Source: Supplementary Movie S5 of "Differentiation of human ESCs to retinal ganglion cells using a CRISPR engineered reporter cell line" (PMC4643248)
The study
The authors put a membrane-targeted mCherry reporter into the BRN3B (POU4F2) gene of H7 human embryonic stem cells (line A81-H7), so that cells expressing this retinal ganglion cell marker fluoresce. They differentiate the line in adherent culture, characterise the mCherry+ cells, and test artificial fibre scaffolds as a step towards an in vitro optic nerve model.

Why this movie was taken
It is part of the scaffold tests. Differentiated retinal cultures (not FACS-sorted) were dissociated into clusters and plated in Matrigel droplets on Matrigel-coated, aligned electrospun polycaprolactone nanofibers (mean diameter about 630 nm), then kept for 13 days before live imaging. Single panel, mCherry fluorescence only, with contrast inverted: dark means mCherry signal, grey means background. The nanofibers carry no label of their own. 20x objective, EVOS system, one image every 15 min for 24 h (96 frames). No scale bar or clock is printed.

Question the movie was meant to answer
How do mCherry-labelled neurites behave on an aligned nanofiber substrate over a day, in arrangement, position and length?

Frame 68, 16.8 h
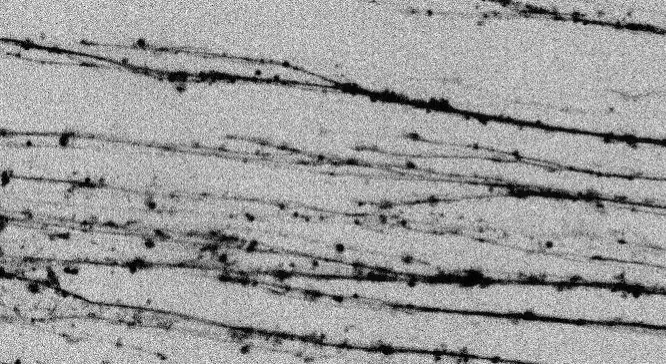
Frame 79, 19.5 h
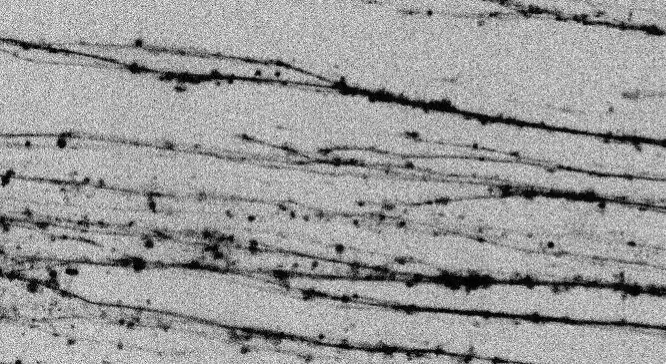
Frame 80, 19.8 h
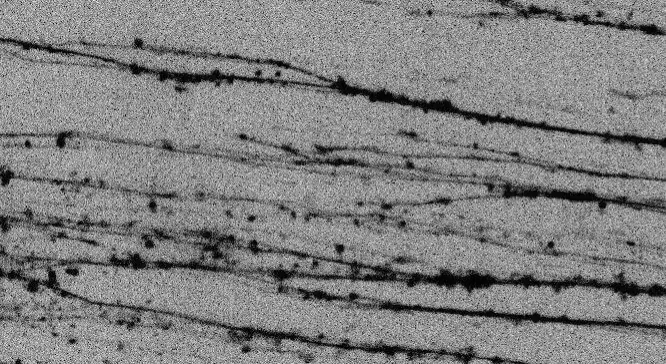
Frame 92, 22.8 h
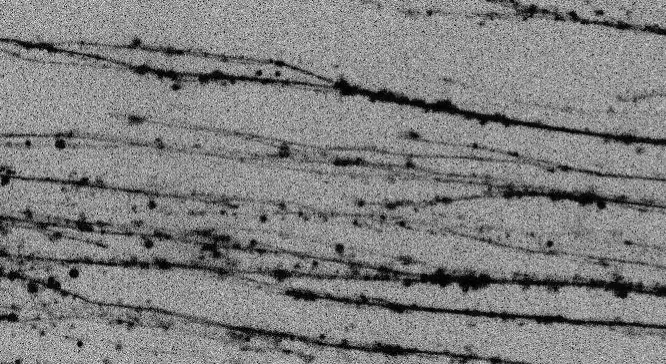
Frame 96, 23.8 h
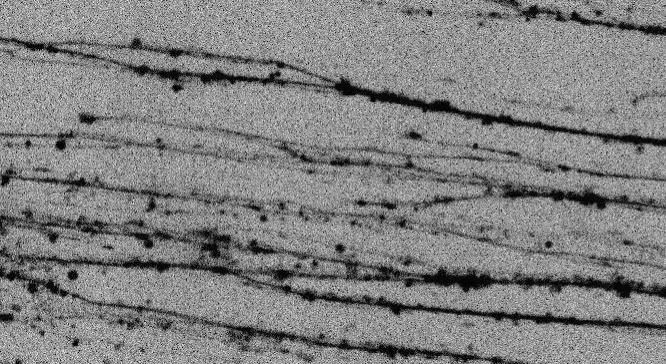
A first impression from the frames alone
The fastest, steadiest run continues where no labelled neighbour is visible. Seen: after about 21.2 h the cone lies ahead of the older slender process and runs parallel to an older strand, with a clear gap between them and no visible line beneath it. It keeps a straight course and covers roughly a fifth of the field between 21.0 and 23.0 h, several times the isolated axon's average pace, then slows by 23.8 h. The notes credit a labelled neighbour as guide, which does not fit this later stretch. Inference: a hidden nanofiber or an unlabelled BRN3B-negative neurite is the likelier guide here. This is one of the movie's better stretches for separating fiber guidance from axon-axon guidance.

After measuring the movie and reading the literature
Nerve tip runs straight across label-free ground
Late in the movie one growing nerve tip passes the end of a labelled fibre it was following and keeps going almost straight for nearly two hours where no labelled fibre can be detected beneath it, but it is no faster there than other tips are elsewhere in the movie.

First, what could not be tested. The fibres and any unlabelled cells are invisible, so what guides this cone cannot be decided from the movie. It is also one cone in one movie.

The run itself is real. Drift is negligible and no frames repeat. The cone moves from x=300 to x=87 between frames 83 and 96, always forward, covering 21% of the field in about 21.0-23.0 h before slowing. Its path is almost straight and exactly parallel to a labelled strand 21-26 px below. Averaging frames before it arrives shows nothing on the later path: contrast 0.04, the typical value for blank ground in 800-900 comparison windows, against 1.48 once the neurite is there and 0.40 for a faint strand nearby. A labelled axon directly beneath is therefore excluded down to about 7% of this neurite's own contrast.

Two parts of the first reading fail. The label-free stretch starts near 22 h, not 21.2 h: in frames 83-87 the cone still runs on the older process, whose tip had itself moved ahead. And the run is not the fastest. Pace is 15.5-20 px/frame along the labelled process and 12-17.5 beyond; another cone makes 16-22 in frames 41-50, and the isolated axon bursts at about 16 while averaging 5. The threefold contrast sets a burst against an average with pauses.

Three of three cones tested cross some ground with no label directly beneath. The other two are weaker comparisons: the second has a labelled strand about 10 px away, and the isolated axon's ground is blank only to about frame 17, after which a faint labelled process lies ahead of it.

A coated fibre is the likeliest guide, from the design of the substrate. An unlabelled neurite or glial process, filopodial contact with the parallel strand, or simple persistence over a short distance all remain possible. Which neurite owns the final tip is probable, not certain.

The paper says of this movie that axons sample and extend on fibre tracks. Fig. 7 shows alignment without fibres or cone tracks, and Fig. S9 is a schematic. Bursty growth, and topography that steers more than it speeds, are known from chick neurons, and retinal cones joining and tracking axons from Xenopus. What remains is one new example of known behaviour, and a well-marked place to image fibres and stain all neurites.

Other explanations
(a) Unlabelled (BRN3B-negative) neurite or glial process on the path, about 0.2. FOR: unsorted culture; cochlear neurites grow faster and straighter on glial precursors. AGAINST: nothing direct either way; Fig. 7b is too low in magnification to pair TAU and mCherry axons.
(b) Labelled neighbour. Directly underneath, x 100-190: excluded at about 7% or more of the neurite's own contrast (0.098 against 1.48). True in frames 83-87. At a distance, by thin filopodia reaching the parallel strand: about 0.1, not excluded.
(c) Persistence without a guide, about 0.1. Only about 115 px are covered, and the course flattens slightly at the end.
(d) The final tip belongs to the reawakened older process, or two tips travel together. The dark cone is continuous through frames 86-89, and integrated signal falls from about 9.5 to 5-6.5 beyond x about 190; this favours one neurite, but a thinner distal axon would give the same fall. Identity unproven.
(e) Drift, repeated frames, display scaling: excluded for the motion.

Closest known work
Nearest: PMC3520951 (opened), time-lapse of chick spinal neurites on ridges and textile fibres. Same: stepwise growth with bursts; topography steers without much changing forward velocity. Differs: chick, micrometre structures, 5-min interval, many cones. Left as new: only one human RGC-type example on sub-micrometre fibres in which a cone outruns a labelled axon and keeps its direction.
PMC4643248 (source, opened): states extension along fibre tracks; no per-cone data.
PMC5855093 (opened): Xenopus retinal cones fasciculate with, cross or track contacted axons; no fibres.
PMC7672226 (opened): neurites faster and straighter on glial precursors.
PMC6716951 (opened): mouse RGC axons about 42 um/h; no scale here to compare.
PMC3587632 (opened): zebrafish retinal axons about 10 um/h.
PMC5618661 (opened): human iPSC-RGC on a grooved scaffold; keyword search returned no live cone tracking.

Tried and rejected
Averaging earlier frames to reveal a hidden mCherry neurite: none found, now against 800-900 blank windows instead of the first 11. My earlier statement that the isolated axon has no visible label ahead was wrong after about frame 17 and is withdrawn: a faint process lies ahead. Straight-band kymograph of that axon missed its path and was replaced. Contact waking the older tip: rejected as causal, since that tip made an earlier excursion near frame 68 and brightened in frames 81-82 before clear contact. Micrometre speeds not given: no scale. S2 and S3 only viewed; speeds not compared because substrate, cells and interval differ.

